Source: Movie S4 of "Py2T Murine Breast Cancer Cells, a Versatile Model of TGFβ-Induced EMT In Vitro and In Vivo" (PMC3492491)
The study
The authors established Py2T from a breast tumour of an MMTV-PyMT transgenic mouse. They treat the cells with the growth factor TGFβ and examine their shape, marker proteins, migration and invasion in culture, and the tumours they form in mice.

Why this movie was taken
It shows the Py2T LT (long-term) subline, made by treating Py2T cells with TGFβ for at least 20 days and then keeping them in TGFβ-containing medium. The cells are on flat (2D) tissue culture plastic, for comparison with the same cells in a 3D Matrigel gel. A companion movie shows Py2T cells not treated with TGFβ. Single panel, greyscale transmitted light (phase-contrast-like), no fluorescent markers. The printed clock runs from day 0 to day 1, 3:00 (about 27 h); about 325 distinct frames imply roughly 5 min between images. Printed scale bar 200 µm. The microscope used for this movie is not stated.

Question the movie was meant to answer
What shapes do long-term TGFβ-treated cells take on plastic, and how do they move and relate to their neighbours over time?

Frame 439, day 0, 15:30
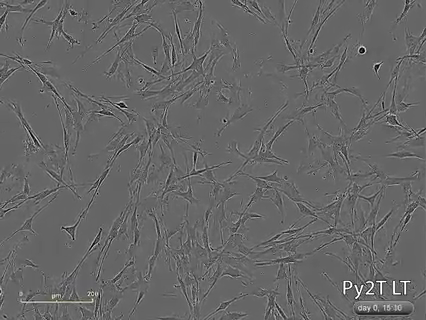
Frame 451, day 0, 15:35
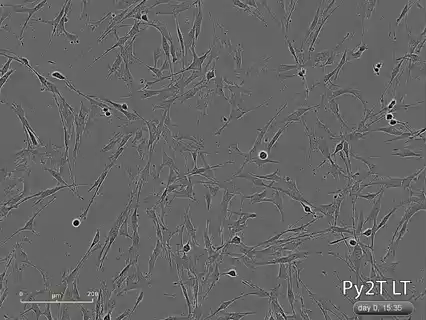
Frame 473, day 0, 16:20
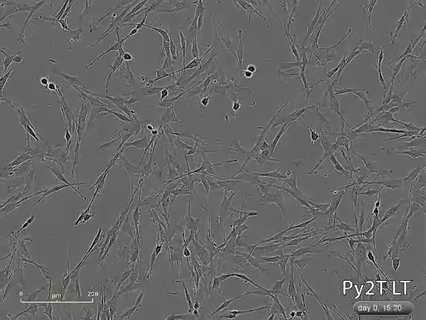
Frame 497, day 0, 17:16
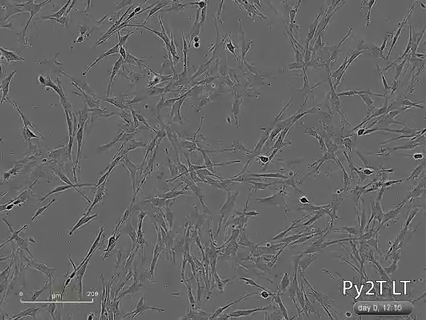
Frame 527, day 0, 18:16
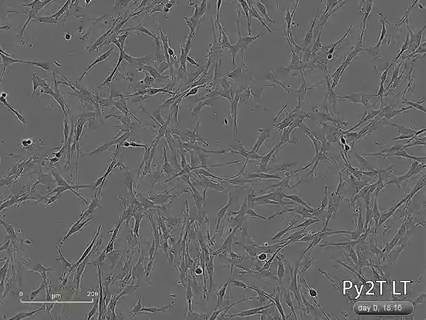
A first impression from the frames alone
Abrupt field-wide step in cell rounding and division about 15 h after plating, following a lull. Seen: by eye on the sheets, only a handful of compact bright bodies are present at frames 435-439, and roughly eighteen are spread across the field at frame 451, about 25 min later by the linear frame clock. This is steeper than the 'roughly doubles' in my note. Many become doublets and respread, so much of the rise is mitotic. Established: G1 synchrony from replating normally blurs over hours. Inference: a rise this sharp after a lull suggests that cells held before mitosis were released together, or that a brief disturbance (temperature, medium, handling) made cells round. Continuous TGFβ alone does not explain the timing.

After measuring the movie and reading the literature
Replated cells divide in a first wave
Freshly replated mesenchymal breast cancer cells divide little for about 13 hours and then more often; the apparent sudden jump at about 15.5 hours is real to the eye but is mostly a short cluster on that rise, probably chance.

Untested first: there is one field, no replicate well, no cell-cycle marker and no incubator log, so the cause cannot be shown.

What is seen. About 197 long-term TGFβ-treated Py2T cells are plated round, spread within about half an hour and divide rarely for about 13 h. Divisions then become more frequent from about 13.5 h and run at roughly 6 to 12 new events per half hour from 15 h to beyond 18 h. The reader's jump is visible: 3 compact bodies at frame 443, 13 at frame 449. By eye, about 65 of 77 events between frames 371 and 531, and 13 of 14 in the jump itself, pass through a clear doublet. They are mostly divisions.

Is it a true step? The clock is continuous and neither position nor brightness jumps. A smooth rise centred near 14.2 h fits better than a step at 15.0 to 15.3 h, and the busiest half hour is unremarkable under it (p 0.53 to 0.66). A step at 13.7 h would fit nearly as well. Each division stays detectable for some 20 to 30 min, so a run of onsets piles up into many round cells.

Against this reading: only 1 onset falls in the 25 min before the jump where 5.9 are expected, then 14 in half an hour where 8.0 are expected. The 12 min jump in bodies is borderline (p about 0.05), and 10 min counts are overdispersed (p 0.011), though 15 and 30 min counts are not. These windows were chosen after the fact and are uncorrected. I keep about 12% for a real short dip and burst.

Why a lull and a wave? The untreated movie has a similar lull and a later rise, from about 17 h, with nothing at 15.5 h. Its cells stayed round for about 4 h. Inferred: replating left most cells early in their cycle, so first divisions follow spreading by a similar number of hours. Release from a pre-mitotic hold is unlikely because cells divide during the lull and the raised rate lasts. A disturbance is unlikely because the round cells divide. The wound movies, viewed by eye, show no obvious step but are a different assay.

Source and literature. The paper uses these movies for shape and migration; Figures 1, 4 and S4 plot no divisions. Replating quiescent fibroblasts to start cycling together is established. What is left is only the timing in this one field.

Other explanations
1) Real sub-hour dip and burst of unknown cause (about 12%). For: 1 onset v 5.9 expected, then 14 v 8.0; 12 min jump p about 0.05; 10 min Fano p 0.011. Against: post hoc windows; 15 and 30 min counts not overdispersed.
2) TGFβ-specific timing (about 7%). For: the Py2T LT rise is about 3 h earlier than in untreated cells. Against: spreading, clumping and cell number differ; one field each.
3) Brief disturbance making cells round (about 5%). For: sudden look. Against: 13 of 14 burst events show a doublet; no field jump; nothing at that clock time in S3. Not testable: logs, and whether S3 ran in parallel.
4) Cells held before mitosis and released together (about 4%). For: dip then burst. Against: rise begins about 13.5 h, high rate persists for hours, mitoses occur during the lull. No G2 marker.
5) Splice, clock or display artefact (about 2%): continuous clock, frame-by-frame rounding.

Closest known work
Nearest: PMC4671069 (opened, passages): contact-inhibited Swiss 3T3 cells trypsinised and replated sparse to start G1/S together. Same: replating as a synchronising step. Differs: other cell type, deliberate quiescence, sampled every 24 h or so, no mitotic time course. PMC3535415 (opened, passages): shake-off cells reattach, spread and enter S phase as a cohort; selected mitotic cells, no TGFβ. PMC4625853 (opened, passages): mitotic synchrony after airway injury; different trigger. PMC3492491 (source, opened): same cells, no division timing. Left as new: only the timing in this one field of Py2T LT cells (lull to about 13 h, rise about 13.5-15.5 h). My searches did not find it in print.

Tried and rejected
First detector missed small and doublet bodies; replaced. A cell counter in a check gave impossible numbers (49, 76) and was discarded; a check gives about 197 and at least 298 (clumps undercounted). Splice, drift, brightness and clock jump rejected. Space-time clustering rejected. The detector misses many Py2T bodies, so S3 was rechecked with looser settings and by eye. A late step at 15.0-15.3 h was fitted and is worse than the ramp, though not by a decisive margin. Some tracks start late because the cell was already round (for example strip 35), and a few merge neighbours (strip 36).

